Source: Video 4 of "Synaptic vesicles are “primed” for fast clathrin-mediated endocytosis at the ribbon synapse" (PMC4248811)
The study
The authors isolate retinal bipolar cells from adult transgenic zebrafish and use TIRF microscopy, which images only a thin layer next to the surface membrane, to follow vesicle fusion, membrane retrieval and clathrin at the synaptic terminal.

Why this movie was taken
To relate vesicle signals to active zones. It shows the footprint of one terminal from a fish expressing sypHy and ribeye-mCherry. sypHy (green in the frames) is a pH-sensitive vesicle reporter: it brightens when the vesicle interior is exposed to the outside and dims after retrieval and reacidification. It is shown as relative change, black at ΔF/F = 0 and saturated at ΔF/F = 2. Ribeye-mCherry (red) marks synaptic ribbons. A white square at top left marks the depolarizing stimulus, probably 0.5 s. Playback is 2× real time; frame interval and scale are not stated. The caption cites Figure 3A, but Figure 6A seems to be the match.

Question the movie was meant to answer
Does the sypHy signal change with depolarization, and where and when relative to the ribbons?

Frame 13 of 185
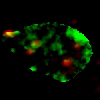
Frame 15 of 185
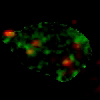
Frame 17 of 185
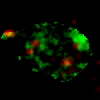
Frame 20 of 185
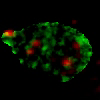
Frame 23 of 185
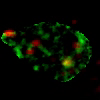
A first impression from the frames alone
The strongest evoked sypHy rise lies off the marked ribbons, between one ribbon and a ribeye spot beyond the footprint edge. Frames show the patch dark before the stimulus, near saturation at 13 and 16-17, and almost gone by 40. Its core lies beside the strong ribbon, not over it. A faint ribeye spot just outside the lit footprint lies close to the patch's other side and could mark a ribbon where the membrane curves off the glass. Known: fusion exposes sypHy. Inference: protein from that unlit ribbon, or fusion without a ribbon, feeds the margin. Low resting fluorescence could inflate the ratio, and the outer spot could be debris or another structure.

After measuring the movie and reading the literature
Brightest evoked patch lies beside a ribbon
In one stimulated nerve terminal, the strongest vesicle-fusion signal appeared near an edge about 0.7 µm from a marked release site, a distance the source paper already reports as common, and nothing ties it to the red spot outside the cell's outline.

Retinal bipolar terminals release transmitter mainly at ribbons. Here the brightest fusion signal sits beside a marked ribbon, near the edge. This is one patch, one stimulus, one cell, and its cause cannot be tested from the movie: raw fluorescence, a repeat stimulus and the pipette side are missing, and the ribbon layer is a still image.

What is seen is firm. The patch rises from ΔF/F 0.03 to 1.79 by frame 13 and falls to 0.07 by frame 39. It exceeds 5 of 5 bright ribbons in 6 of 6 frames after the stimulus, and its 1.45 box mean exceeds the largest later excursion, 0.78.

The proposed source, a ribbon beyond the footprint, is not supported. The outer spot lies about 1.5 µm from the core; the neighbouring ribbon lies 0.68 µm away. As the response begins, margin nearest the outer spot reads about 0.25, while the patch and margin on its far side read 0.74-0.80. Other red spots lie outside the outline. Green is masked there, so the spot's identity stays open.

Ordinary fusion at or around the neighbouring ribbon is the simplest account. The distance is common in the paper's 161 ribbons from 38 cells (Figure 6C) and that ribbon also rises. Evidence against deserves equal weight: one rim pixel in ten is as close to a ribbon, the patch crosses threshold by frame 12 and the ribbon at frame 13, and decay does not discriminate, because the whole footprint decays at about 6.1 s and the patch at 2.8 s. I had thought the margin peaked first; a one-pixel ROI shift reverses that.

Local delivery by the fluid jet remains a rival. Video3's response is lopsided, but this cell's is no more so than its later background. A small green shift followed the stimulus in Video1 (0.04 to 0.18 px). Low resting fluorescence is less likely: the patch is quieter than 34 of 34 equally clipped discs, though noise is only a proxy.

Figure 6A already prints the patch, and the paper says that diffuse and ribbon-remote signals occur. All that remains is an unremarked detail of one published footprint. A repeat stimulus from the other side, with raw F and F0, would decide between delivery, edge optics and local fusion.

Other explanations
1. Local delivery or push by the jet, about 15%. FOR: depolarizing fluid was puffed from about 2 µm away; right rim rises, left rim does not; Video3's response is lopsided (dipole 0.27 against at most 0.14 in frames 1-95). AGAINST: in this cell the evoked dipole is 0.19, no larger than later windows (median 0.20, 95th percentile 0.33), and 0.07 with the patch removed, so no general one-sidedness is shown. Patch extends about 10 px inward. Synaptophysin-EGFP did not change. Video1's green footprint moved from 0.04 to 0.18 px after its stimulus: tiny, but above its baseline SD of 0.03, and another cell.
2. Low F0 inflating the ratio, about 8%. AGAINST: compared with discs equally clipped at zero, the patch is quieter than 34 of 34 late (8 of 8 on the rim), and 86% of 72 before the stimulus (94% of 33 on the rim), opposite to a dim site. Still a proxy; fewer moving vesicles would also be quiet.
3. Fusion away from any ribbon, about 7%. FOR: early margin onset. AGAINST: a ribbon is 0.68 µm away and faint red spots (31-41) lie inside the footprint.
4. Feed from the outer red spot, about 2%. AGAINST: at frame 12 the margin 5-15 px from the spot reads 0.24-0.26, at 15-20 px 0.74, at 30-40 px 0.80. Three other red spots lie outside, 9-25 px from the edge. Green is masked outside, so whether the spot belongs to the cell is untested.

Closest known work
Nearest: PMC4248811 (opened; source). Same cell and patch in Figure 6A, with the class of signal plotted in 6C. Left as new: only the remark that this footprint's largest signal sits near the margin beside a ribbon.
PMC6598641 (opened, passages): sypHy events at single bipolar ribbons and their clearance by diffusion; line scans, no footprint map.
PMC2794884 (opened, passages): TIRF with labelled ribbons to separate synaptic from extra-synaptic events in goldfish; a method.
PMC11580022 (opened, passages): exocytosis at ribbons, endocytosis mostly elsewhere; no sypHy map seen in the passages.
PMC4786419 (opened, passages): ribbon and non-ribbon line scans; no such patch seen in the passages.
Zenisek 2008 (PMC2290766): not readable here. Its title concerns ribbon and extraribbon exocytosis.

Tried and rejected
Margin peaking before the ribbon: withdrawn, depends on a one-pixel ROI shift. General one-sided response in this cell: not above later windows. Saturation and chance as causes: rejected. Ribbon positions as motion check: unusable, red static. Onset order pointing to the outer spot: opposite. Video2 map, first failed, now run: clathrin gain is largest beside one of its two large ribbons, toward an edge. It is another reporter and cell, so it only shows that an off-centre patch is not unusual. Searches found no closer paper.

